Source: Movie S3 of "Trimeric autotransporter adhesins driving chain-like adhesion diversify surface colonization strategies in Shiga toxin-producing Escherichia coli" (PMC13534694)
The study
The authors examine LEE-negative STEC known for a chain-like adherence pattern on host cells, which depends on the adhesin EibG. They use live imaging, flow chambers, genomics and mutants to study how these bacteria colonise surfaces.

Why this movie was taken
It belongs to the flow experiments. Bacteria, most likely strain JNEC-KY208Δstx1 (Shiga toxin gene deleted, eibG intact), were left to settle on the glass of a chamber for 15 min, then a syringe pump supplied LB medium at room temperature. In the set-up described, medium enters from the right. The low flow used is 0.1 µL/s, about 22 µm/s near the surface; whether the rate changes during this file is not certain. Label-free phase contrast, single panel; bacteria appear dark on grey. The printed clock runs from 00:00:00 to 01:11:00 (h:min:s), about 10 s per frame. Scale bar 50 µm.

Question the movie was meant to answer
How do bacteria on the glass behave over time under medium flow, and does this differ with how the cells are arranged?

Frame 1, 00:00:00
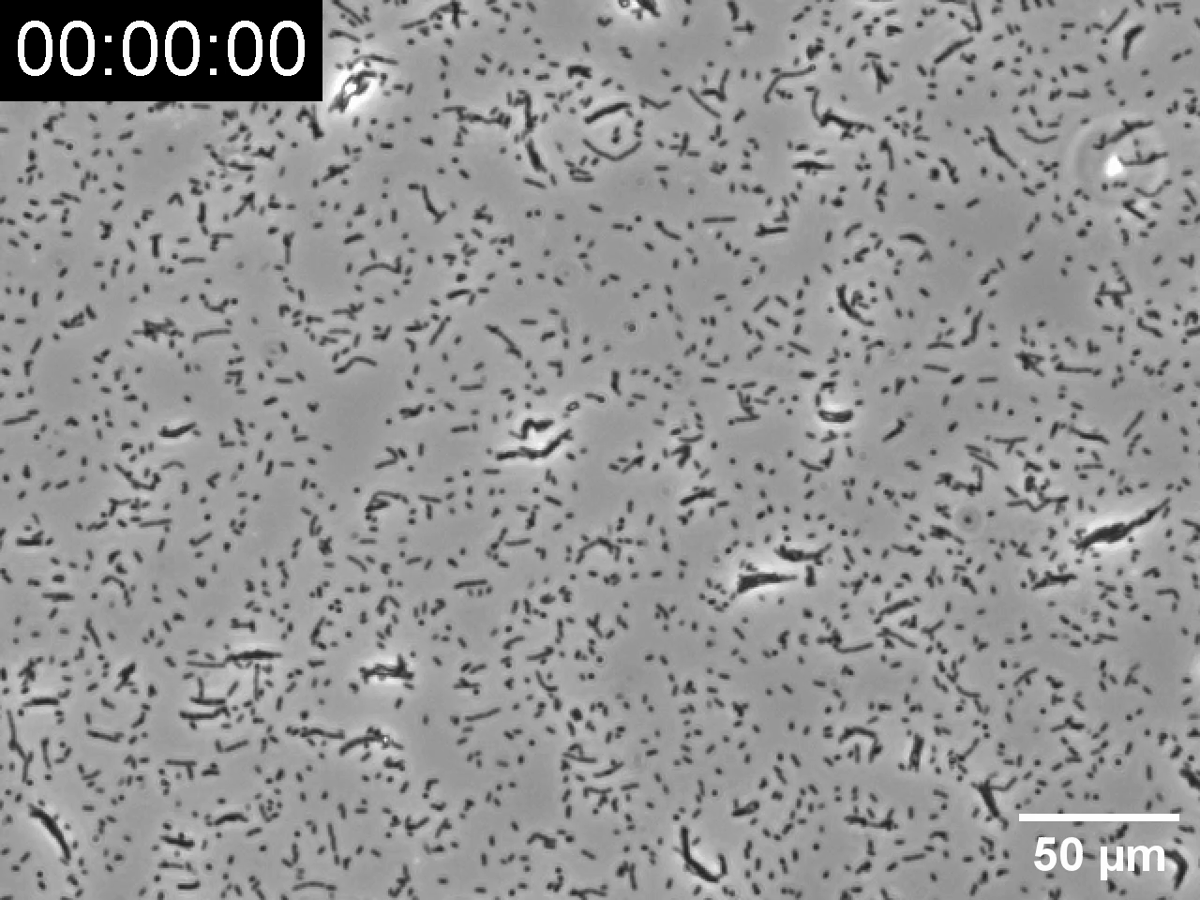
Shiga toxin-producing E. coli have settled on glass, and the medium flow to come will test each cell's hold on the surface and on its neighbours. This LEE-negative strain lacks the intimin-based attachment system of classical enterohaemorrhagic E. coli. It probably relies here on EibG, a trimeric autotransporter adhesin anchored in the outer membrane; in other work EibG sits mainly at cell poles and joins cells into chains by binding its own kind (PMC12511318). Room temperature slows growth in LB, and in other STEC cold lowers EibG synthesis to the limit of detection (PMC4352079), so adhesion here may draw mostly on protein already made.

The starting population is mixed. Most bacteria are scattered single rods or pairs a few micrometres long, and some look like dots, perhaps because they stand on one pole. Among them lie straight, bent or branched chains roughly 10 to 20 µm long, plus a few thick bundles whose bright halos suggest that cells are packed or stacked. These assemblies therefore already exist at clock zero; they may have formed in culture or during the 15 min settling. Cell-to-cell adhesion by EibG is a likely cause, but incomplete separation after division or filamentation could also give such lines. Chains point in many directions, with no clear common alignment to flow. One frame cannot separate firmly attached cells from merely resting ones, nor show whether the medium is moving yet.

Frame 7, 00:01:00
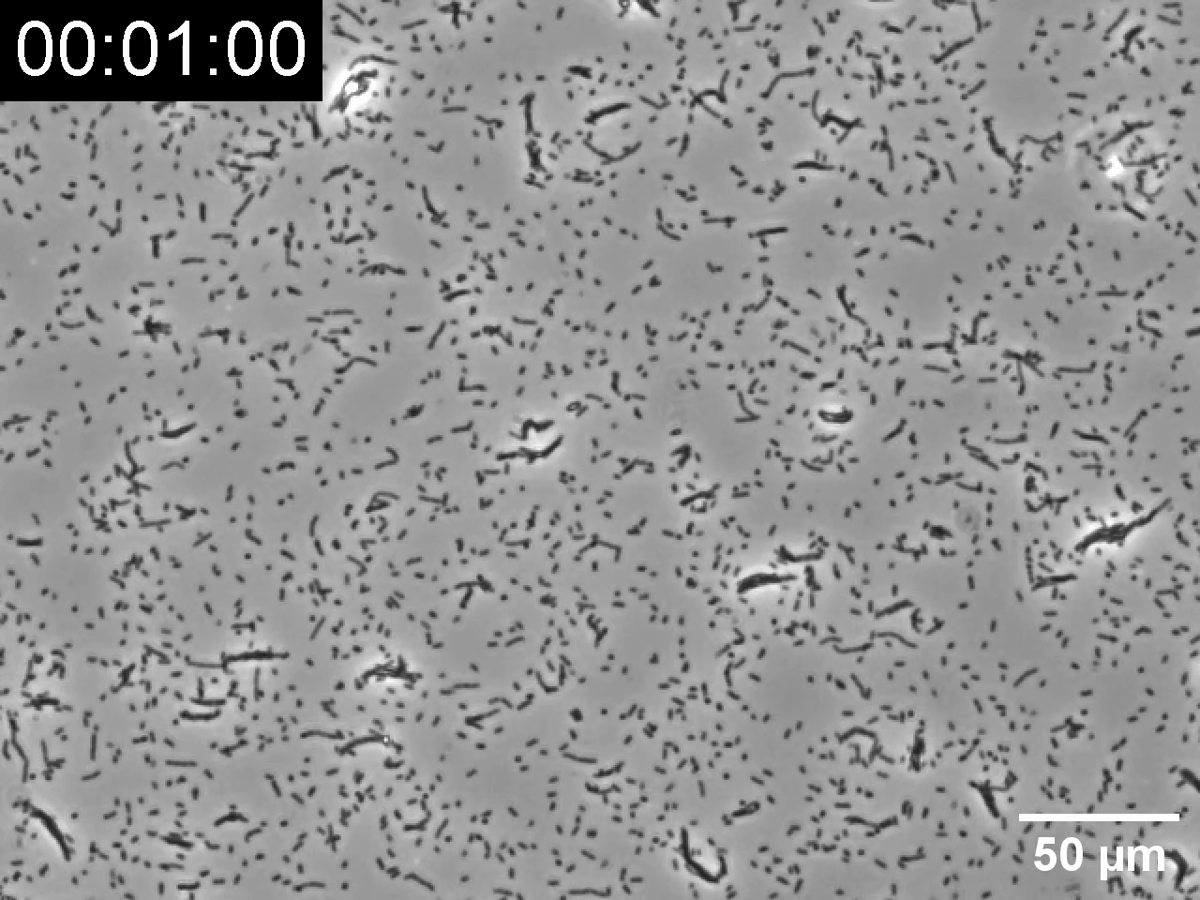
The flow has barely started, so this minute shows which bacteria are free rather than which can resist drag. Most singles and pairs are unattached: besides jittering and turning individually, they drift together about 1 µm downstream in each 10 s at first, roughly 0.1 µm/s. A disturbance then passes through. The loose cells shift about 5 µm upstream, smear along the flow axis at 00:00:30, move about 10 µm downstream between 00:00:40 and 00:00:50, and return to slow drift. The big bundles stay sharp and in place, so the fluid moved and not the chamber; a pump start or pressure pulse is the likely cause. The number of loose cells stays near 1,350 to 1,400, except in the smeared frame, because little fluid has yet crossed the field.

Most thick bundles and several long chains keep their positions through the disturbance, so they were already bound to the glass. Being in a chain is not enough, though: a branched chain that arrives near the upstream edge by 00:00:40 drifts along with the single cells and is evidently not anchored. Contacts with the glass probably decide. EibG is a plausible link, but without a mutant here its role is not shown.

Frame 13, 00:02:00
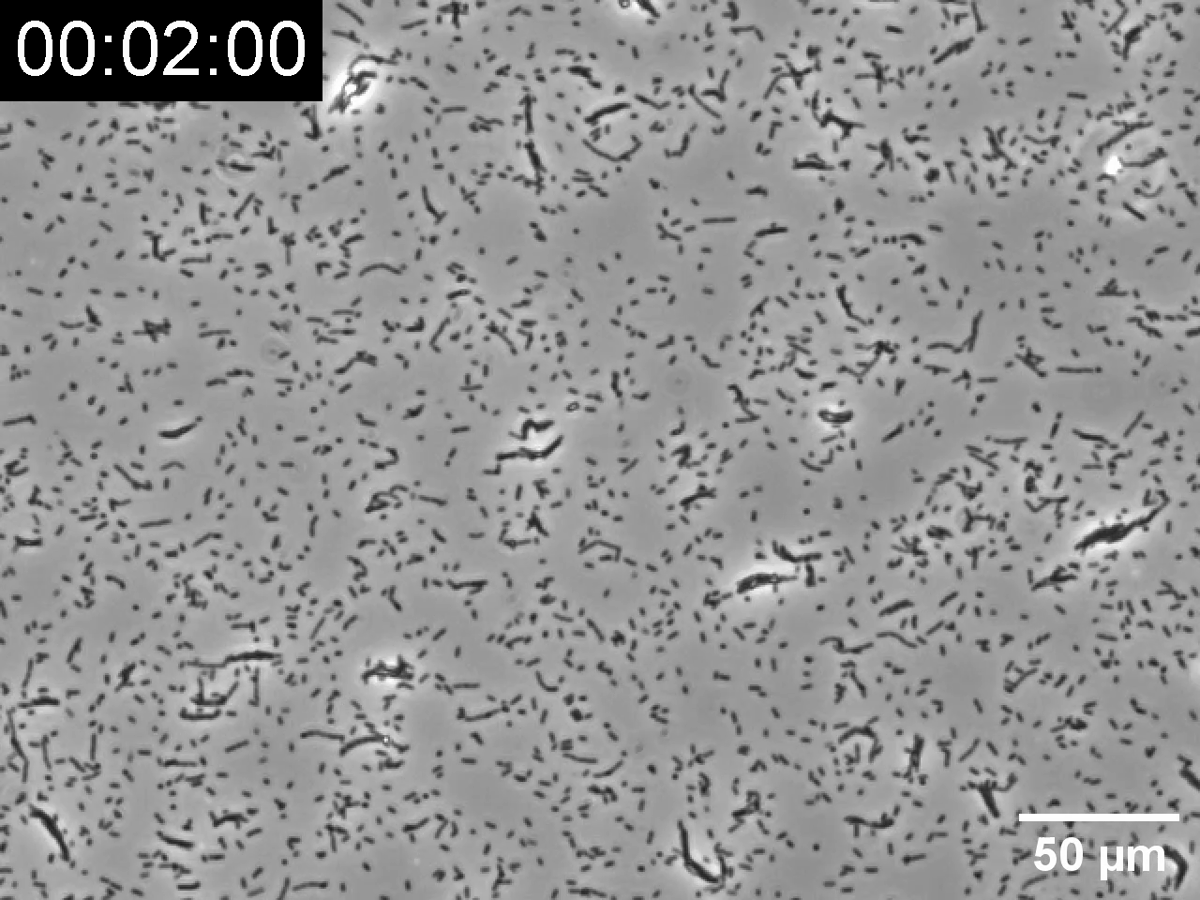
Flow now picks up steadily, and the surface-held population stays put while everything loose moves faster past it. The free cells' common drift rises from about 1 µm per 10 s at the start of the minute to about 4 µm near 00:01:30 and about 15 µm just before 00:02:00, roughly 1.5 µm/s. That is still far below the stated near-surface speed, so the pump or chamber is probably still coming up to pressure. Loose cells have not declined in number, which fits a supply of equally loose cells upstream.

The thick bundles and several long chains, including the halo-edged bundles and the chains lying along the flow, keep their place and outline for the whole minute. In contrast, the branched chain that entered earlier is carried past a compact oblique group and out of its neighbourhood by about 00:01:40, while that group does not move. Membership of an assembly therefore does not secure a cell; contact with glass probably does. Short pieces that appear beside anchored assemblies mostly leave again within a frame or two, as expected for passing cells pressed briefly against an obstacle. Growth is not evident on this time scale.

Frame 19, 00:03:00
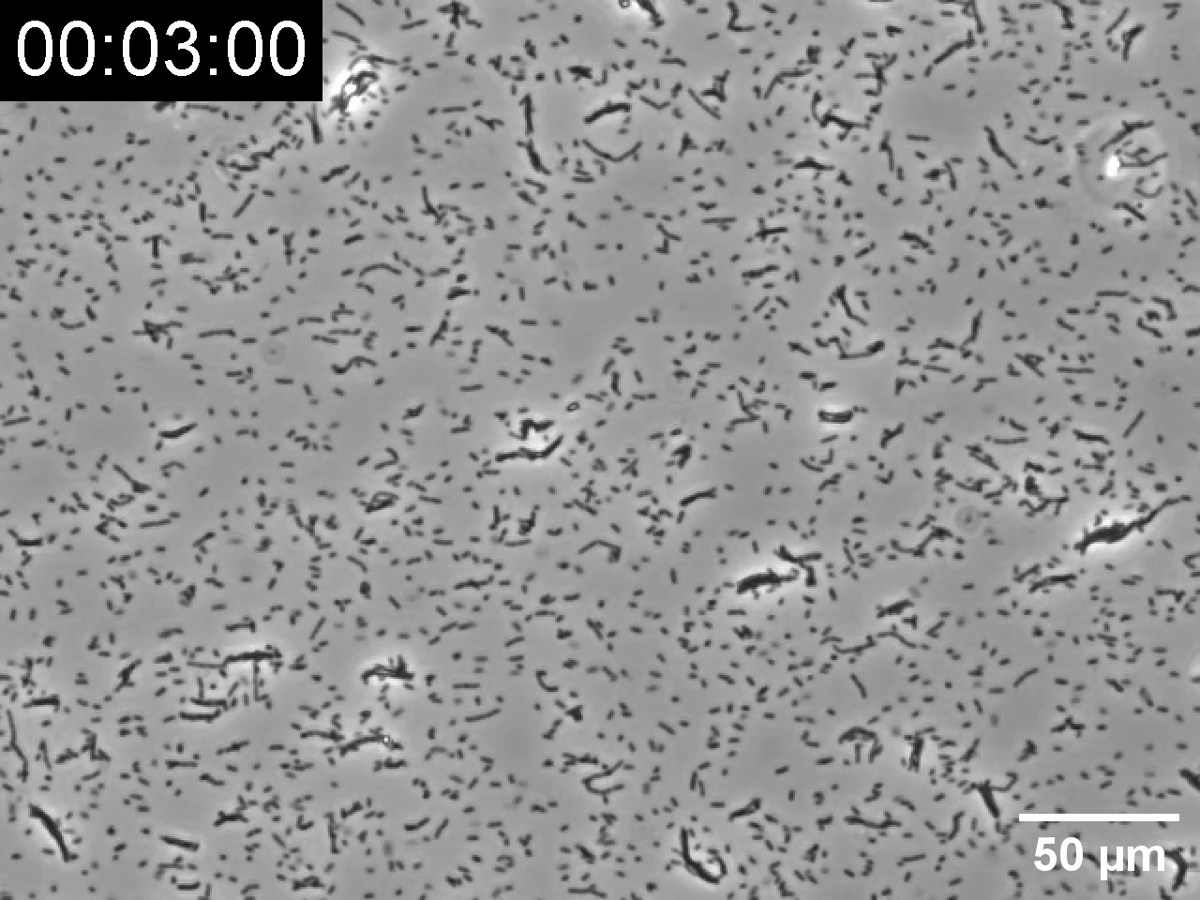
Passing cells now move too far in 10 s to be matched from frame to frame, so flow is probably still rising, yet the anchored set does not change. Size separates the two states sharply. Over these first three minutes, about nine in ten of the largest chains and bundles stay in place, about half of the short chains and roughly a fifth of pairs do, whereas singles hold no more often than chance overlap would give. The number of loose cells remains near 1,300, so departures are still balanced by cells arriving from upstream.

Several held chains lie across the flow or stay bent, including the long crosswise chain, the curved one beside it, the side branches of one bundle and a thin, bent chain. A chain tethered at one end should eventually swing downstream like a weathervane, so these probably touch the glass at several points. The test is still weak, because the drag they feel may not yet be at its full value. A compact oblique group appears to change shape at every step, but its core is constant; passing cells press against it and leave. Growth is not evident yet.

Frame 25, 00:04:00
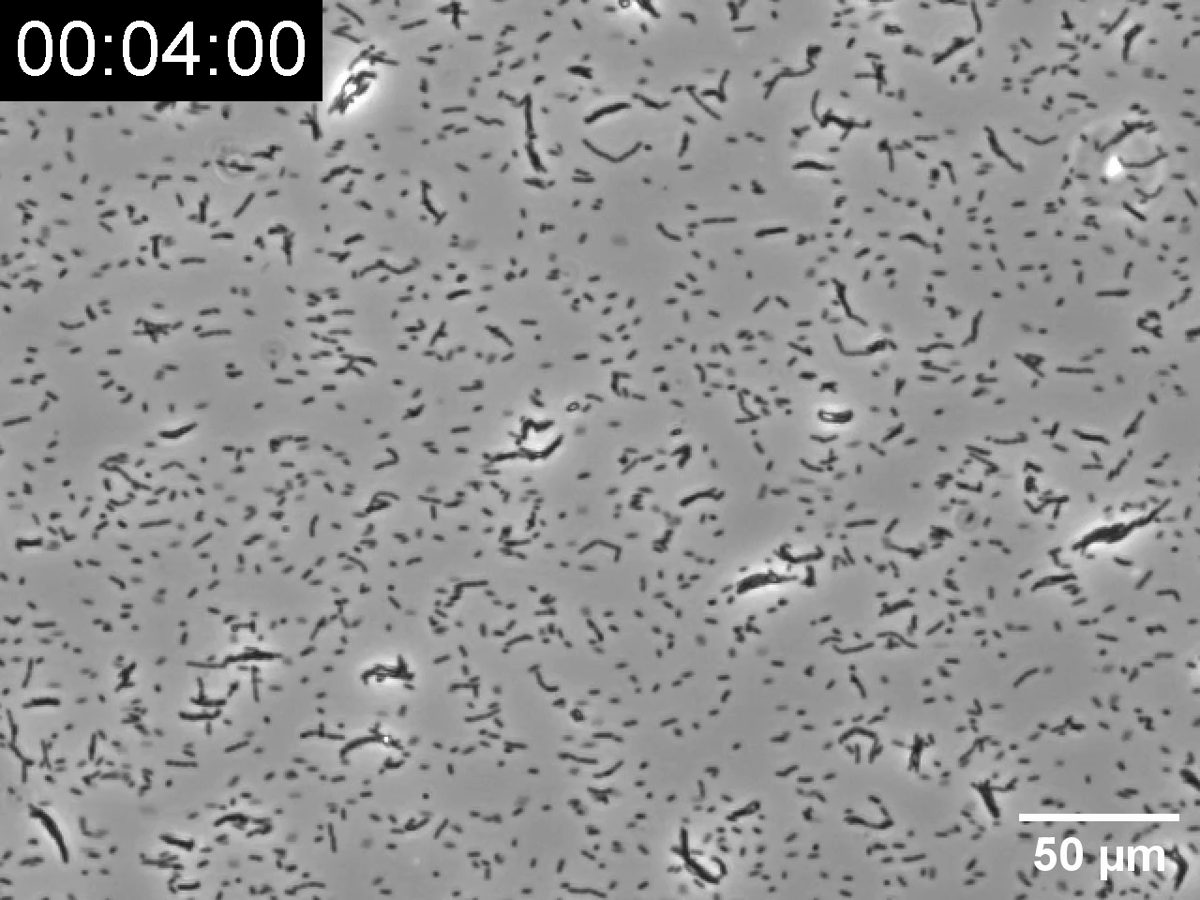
Flow is now thinning the loosely held population while the anchored chains stay. Loose cells fall by about a quarter during this minute, from about 1,300 to about 1,000 in the field, so departures now exceed arrivals from upstream. Some cells are pale and blurred, probably because they move fast or drift above the glass and out of focus.

The anchored assemblies do not yield to the stronger transport. The long crosswise chain, its curved neighbour and a thin chain standing at a right angle to the flow beside a bundle all hold, again favouring several glass contacts, although a single firm contact could also serve until drag is high enough to turn the chain. The branched bundle keeps both its core and its V-shaped side branch; apparent changes in the branch come from cells passing over or resting beside it. The compact oblique group likewise keeps a constant core while its visitors come and go. Lasting attachment to glass, and not the look of an assembly in one frame, therefore marks the bound population. Growth is not evident over a single minute.

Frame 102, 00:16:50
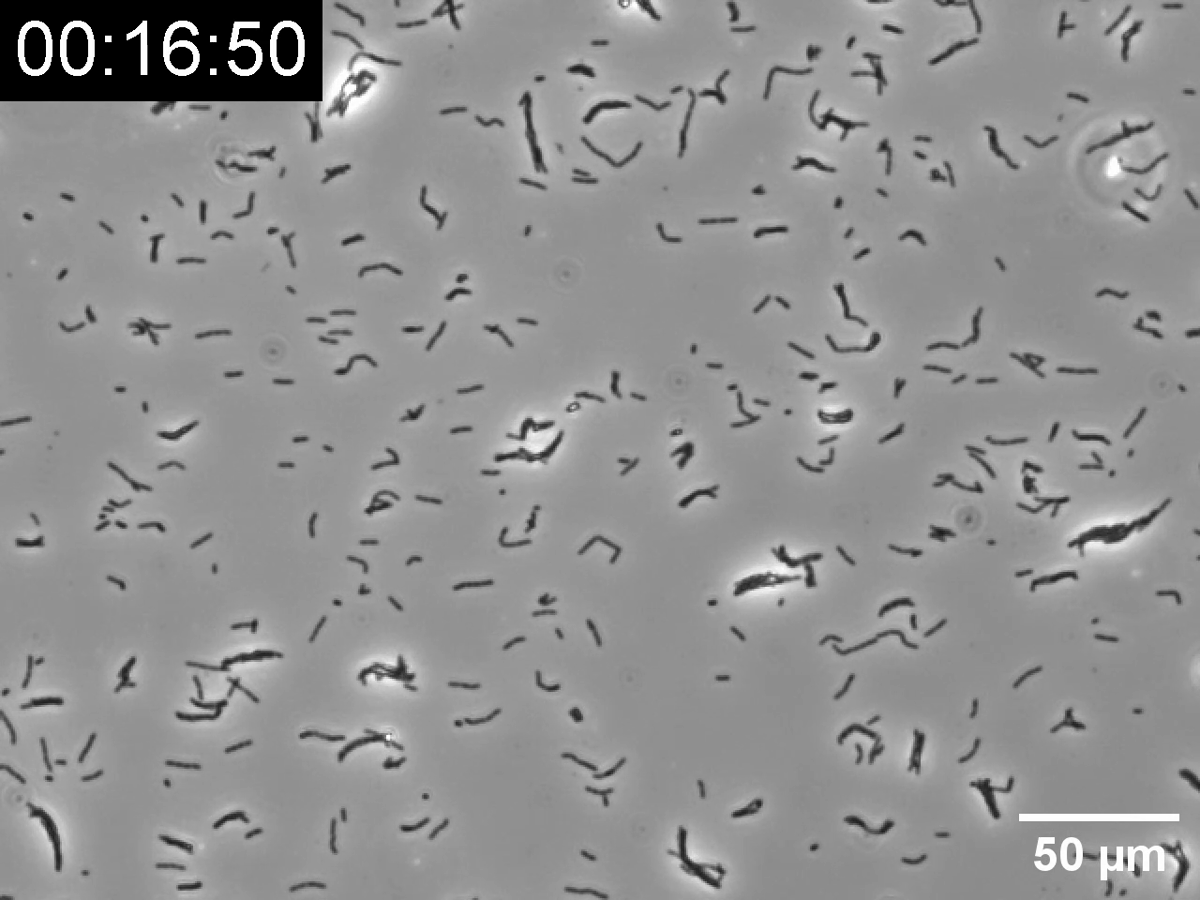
Flow has now washed out the free cells and left the bound population exposed. About 1,000 loose bacteria at 00:04:00 become about 80 by 00:06:00 and about 20 by 00:06:30. Free cells probably vanished as the upstream supply ran down, though a change in pump rate cannot be excluded.

About 300 attached objects remain, and nearly nine in ten were already in the same place at clock zero, including most of the small ones. Flow therefore mainly revealed what had bound during settling. Some new cells do attach: a flow-aligned rod near the arched chain arrives at about 00:04:20 and stays, whereas two dot-like cells that arrived at about 00:03:50 and 00:07:10 let go at about 00:10:20 and 00:12:30. A small contact area, perhaps one pole, may explain their brief hold.

Drag also turns weakly anchored chains. The right-angle chain beside the bundle holds its lower end while its upper end swings downstream. A steep chain near the arched one and a short rod below the long wavy chain pivot the same way, each around one held end. Growth has begun: the area covered by attached bacteria rises about 5% from 00:10:00, with almost no arrivals. A straight rod near a small cluster also kinks gradually from about 00:15:00, perhaps at a division site.

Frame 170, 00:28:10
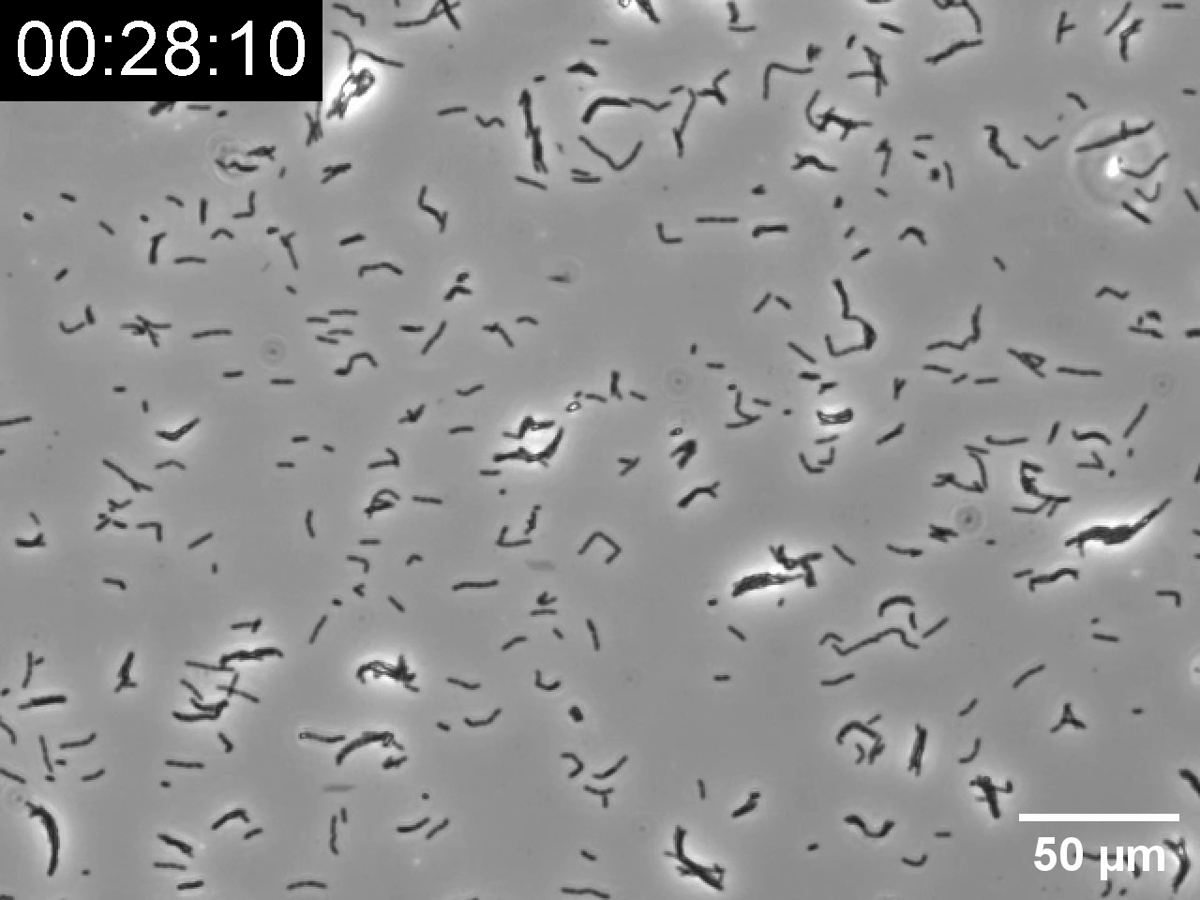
The bacteria left on the glass have become a nearly fixed population that grows in place. Almost every bundle, chain and remaining single keeps its position over these 11 minutes, and only a few faint, smeared cells pass. Covered area rises by about 9% with almost no new attachment, and isolated rods and short chains are typically about 15% longer than soon after the washout. That fits slow elongation at room temperature, with daughters staying joined.

Growth also changes shape. Several straight rods are newly kinked, one until its short upstream segment stands across the flow, and gaps have narrowed or closed between an arched chain and its neighbour and within a hooked chain. Lengthening between held points explains such changes better than drag alone, because some segments turn across the flow.

Drag still acts where hold is one-sided. The short rod below the long wavy chain keeps its upper end and swings its lower end downstream until it lies near the flow axis. One isolated, slightly oblique rod near the downstream bundles steepens slowly, then folds between about 00:23:30 and 00:24:10, its upstream end passing over and downstream while its lower end holds. EibG's part remains untested here.

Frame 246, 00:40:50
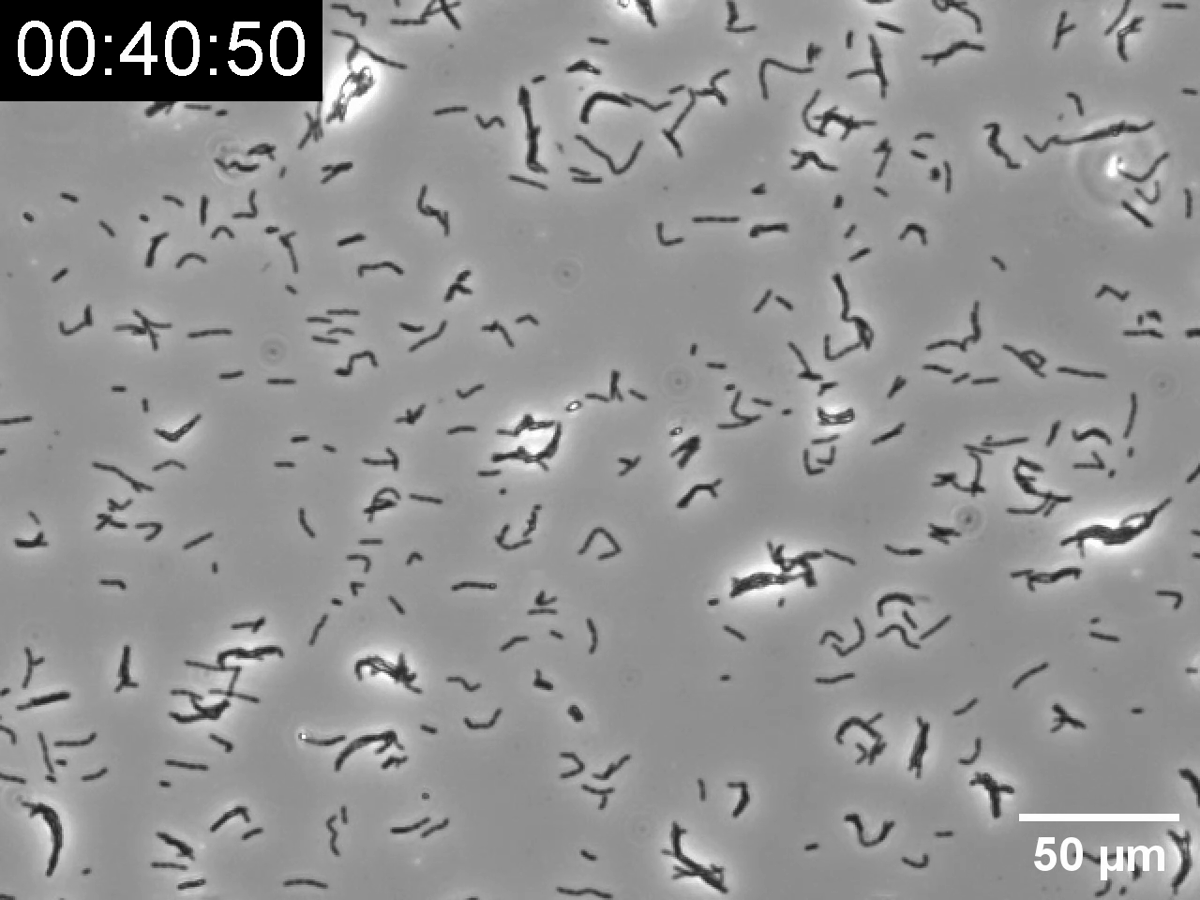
The bound community now changes mainly from within: nearly every bundle, chain and remaining single keeps its place, while attached assemblies grow, bend, split and loosen. Covered area rises by about 11% over these minutes, and isolated rods and short chains are typically over a quarter longer than after the washout, a pace that would double them in roughly 80 to 90 min. A dot-like single that had attached during the flow lets go at about 00:30:00, a rare loss.

The long wavy chain has parted near its middle by about 00:29:30. Its downstream half then folds into a hook, its free end lying across the flow, and both halves stay, so each grips the glass independently of the other. A chain can thus lose a cell-to-cell link without losing its cells. Since both halves are growing, compression and bending at the joint may have helped break it.

The spindle-shaped bundle gains a gap between strands, as if one had bowed outward, and several small chains become more bent or zigzagged. Growth between anchored points would produce such buckling, though slipping links may contribute. Drag still acts on weak hinges: one oblique rod near the spindle bundle turns steeper from 00:36:50 to 00:40:50, its upstream end swinging downstream around its lower end.

